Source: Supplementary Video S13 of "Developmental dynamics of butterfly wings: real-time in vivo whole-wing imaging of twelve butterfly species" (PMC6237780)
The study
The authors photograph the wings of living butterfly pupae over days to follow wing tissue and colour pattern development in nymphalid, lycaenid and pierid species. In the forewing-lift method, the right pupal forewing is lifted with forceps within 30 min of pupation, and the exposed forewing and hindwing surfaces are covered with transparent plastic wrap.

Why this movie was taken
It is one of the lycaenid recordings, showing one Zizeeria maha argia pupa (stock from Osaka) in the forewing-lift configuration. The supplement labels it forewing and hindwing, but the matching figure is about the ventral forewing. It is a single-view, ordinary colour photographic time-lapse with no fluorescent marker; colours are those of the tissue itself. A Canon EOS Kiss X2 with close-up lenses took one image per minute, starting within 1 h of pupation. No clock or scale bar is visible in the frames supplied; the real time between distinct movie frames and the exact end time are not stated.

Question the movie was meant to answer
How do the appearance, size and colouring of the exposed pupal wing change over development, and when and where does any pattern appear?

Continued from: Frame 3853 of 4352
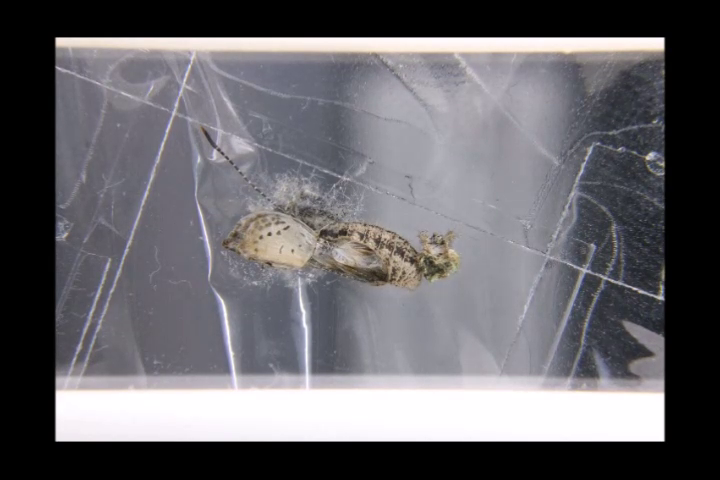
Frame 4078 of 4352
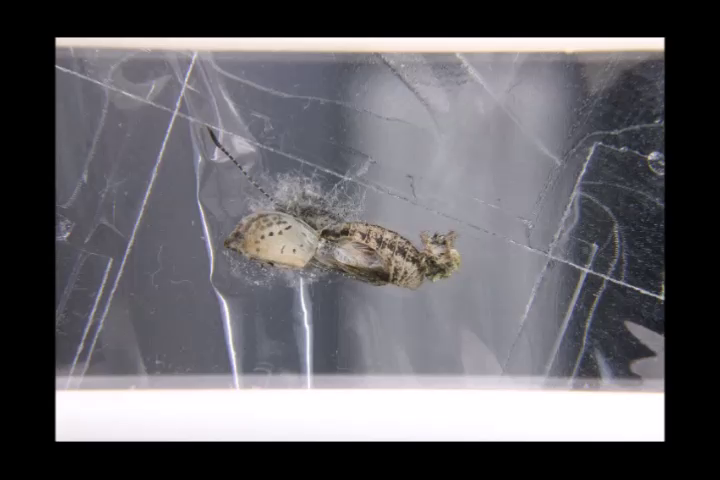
The butterfly makes no visible progress in emerging and is either quiescent, exhausted or dead. The antenna's banded shaft keeps its line, and the club looks only slightly more bowed, with its dark face still showing. A change this small and one-sided could be drying cuticle curling or a slip against the wrap, so it gives no good evidence of muscle activity and leaves my earlier case for a living animal resting on the previous swings. The animal's slight displacement is shared by the wrap and is not movement of its own.

The forewing's spots and cream ground persist unchanged, as expected of melanin and dry cuticle in finished scales, which need no living cells to hold their colour. The hindwing stays whitish and streaked, so its drying is probably complete. Neither wing expands. In butterflies generally, wing cuticle stiffens after emergence, so normal inflation is becoming less likely.

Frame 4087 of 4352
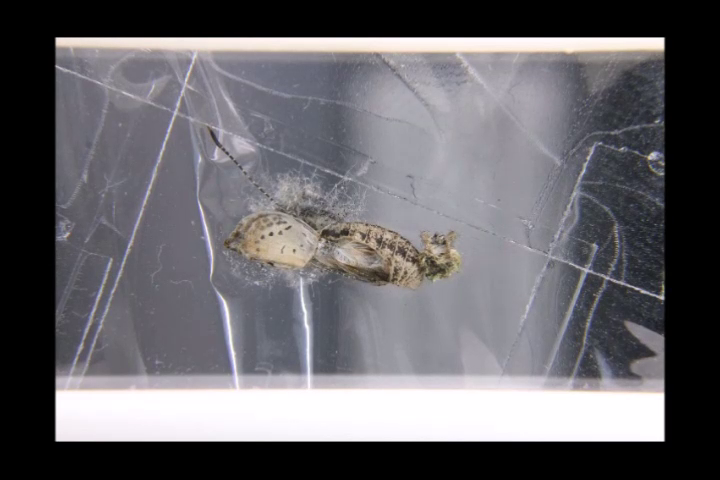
The butterfly stays stalled in partial emergence, and nothing on its wings visibly changes over this short interval. The forewing's spots and cream ground, and the whitish, streaked hindwing, look the same, and neither wing expands. The freed antenna keeps its line and its club still shows the dark face, so it gives no new sign of muscle activity.

The abdomen keeps its place relative to the forewing, so there is no sign of an abdominal contraction either. The scene brightens during the interval, as it does at a regular spacing through the recording, probably when room lights come on; the animal shows no visible response to it.

These frames do not settle whether the animal is resting, exhausted or dead. The finished pattern cannot help, because pigment and dry cuticle persist without living cells.

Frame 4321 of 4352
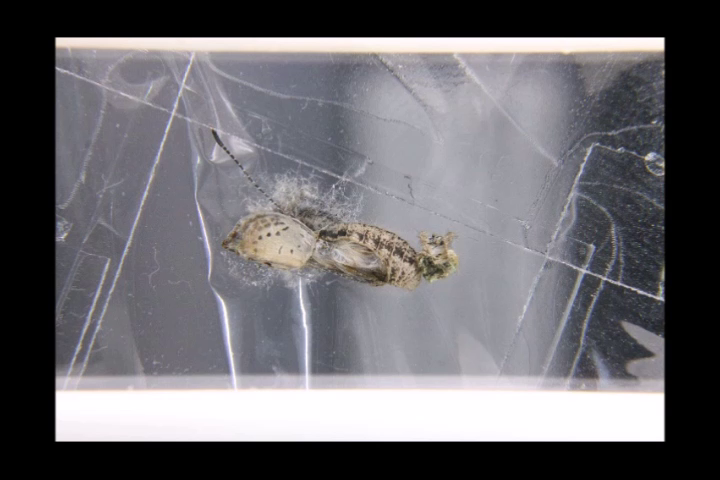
The butterfly is probably passively drying and settling, with no further progress in emerging. The freed antenna has moved slightly, its tip leaning less toward the forewing's free end and its club looking straighter and slimmer. The rest of the animal drifts a little the other way together with the wrap, so the antenna's shift is real relative to the body. It is small, slow, not followed by a return, and lacks the repeated swings seen earlier, so loss of water from the cuticle or slackening wrap explains it as well as a last muscle contraction.

The forewing, hindwing and abdomen move almost as one rigid piece, and the same slow to-and-fro drift has recurred throughout the recording, so it is a movement of the mount and not of the animal. The abdominal blotches keep their arrangement. The forewing keeps its cream ground and spots, the hindwing stays whitish and streaked, and neither expands. Normal inflation has probably failed, but stillness alone cannot establish death.

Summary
A pupal wing is a two-sheeted epithelial sac whose scale cells build cuticle and later make pigment. Times are frame numbers. At frame 1 the lifted forewing was translucent and unpatterned. By about 121 pupal cuticle had tanned into fixed mottling on the forewing and abdomen, a spot near the free end first. Both wings then slowly lost transparency. The forewing whitened, faster from about 2009 to 2368, probably as scale cells laid down colourless, light-scattering cuticle, and turned cream by 2881 while the abdomen went from green to tan. Between 2926 and 3358 the forewing warmed to amber, dark spots sharpened in place, and ground and body darkened while most spots were still forming. From 3358 the forewing ground paled again around persistent spots and the hindwing base whitened with it, probably as fluid gave way to air. An antenna broke free at about 3465 and swung repeatedly until about 3617. The outer hindwing whitened only near 3769–3833. Neither wing expanded by 4321, so emergence stalled.

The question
The movie answers most of this. For the ventral forewing the order is clear: translucent (1), mottled by pupal cuticle (121–1999), whitish to cream (2368–2926), then spotted. The first adult spot grows slowly from about 3000, toward the leading edge in the amber outer area; the rest of its arc and the isolated basal marks rise from about 3150 and are sharp by 3260. Fainter early marks could be hidden by mottling. The hindwing goes from green through whitish to dark and whitish again without clear spots, but much of it is covered. The forewing's outline stays the same from early to late, though without a scale bar small changes would be missed. No clock is shown, but scene brightness cycles every 480 frames, about 320 bright and 160 dim. If this is a 16 h light, 8 h dark day, as used elsewhere for this species (PMC2931505), one frame is 3 min: first spots come at a little over 6 days and emergence at 7.2 days, matching the usual pupal period of about 7 days (PMC2931505, PMC8320941).

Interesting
1. The forewing ground darkened as the spots formed, then paled while they stayed (3161–3457). Much of that darkening may have been wet, translucent scales over a dark background, not pigment. Another pupa of this species in the study paled in the same way before its case opened, so I am fairly confident. Polarised or spectral imaging, and wetting and redrying dissected wings, would separate pigment from scattering.

2. The hindwing whitened in two steps: its base together with the forewing (3377–3497), its outer part only at about 3769–3833. In the other pupa the exposed hindwing paled in one quick sweep before the case opened. Here the case may have broken before resorption was finished, leaving the rest to evaporate. The pause is clear but its cause is not. Fluorescent dye in the fluid, with humidity varied, could test this.

3. Forewing whitening reached the streaked region toward the tip late and incompletely (2368–2745) before that region yellowed, while the narrow tip stayed dark. Scales may mature from base to tip, or lifting may have delayed or damaged distal tissue; in the other lifted pupa the forewing stayed greyish green when its hindwing was already white, which favours some effect of lifting. My confidence is low to moderate. Staging scales by electron microscopy in lifted and unlifted wings would distinguish them.

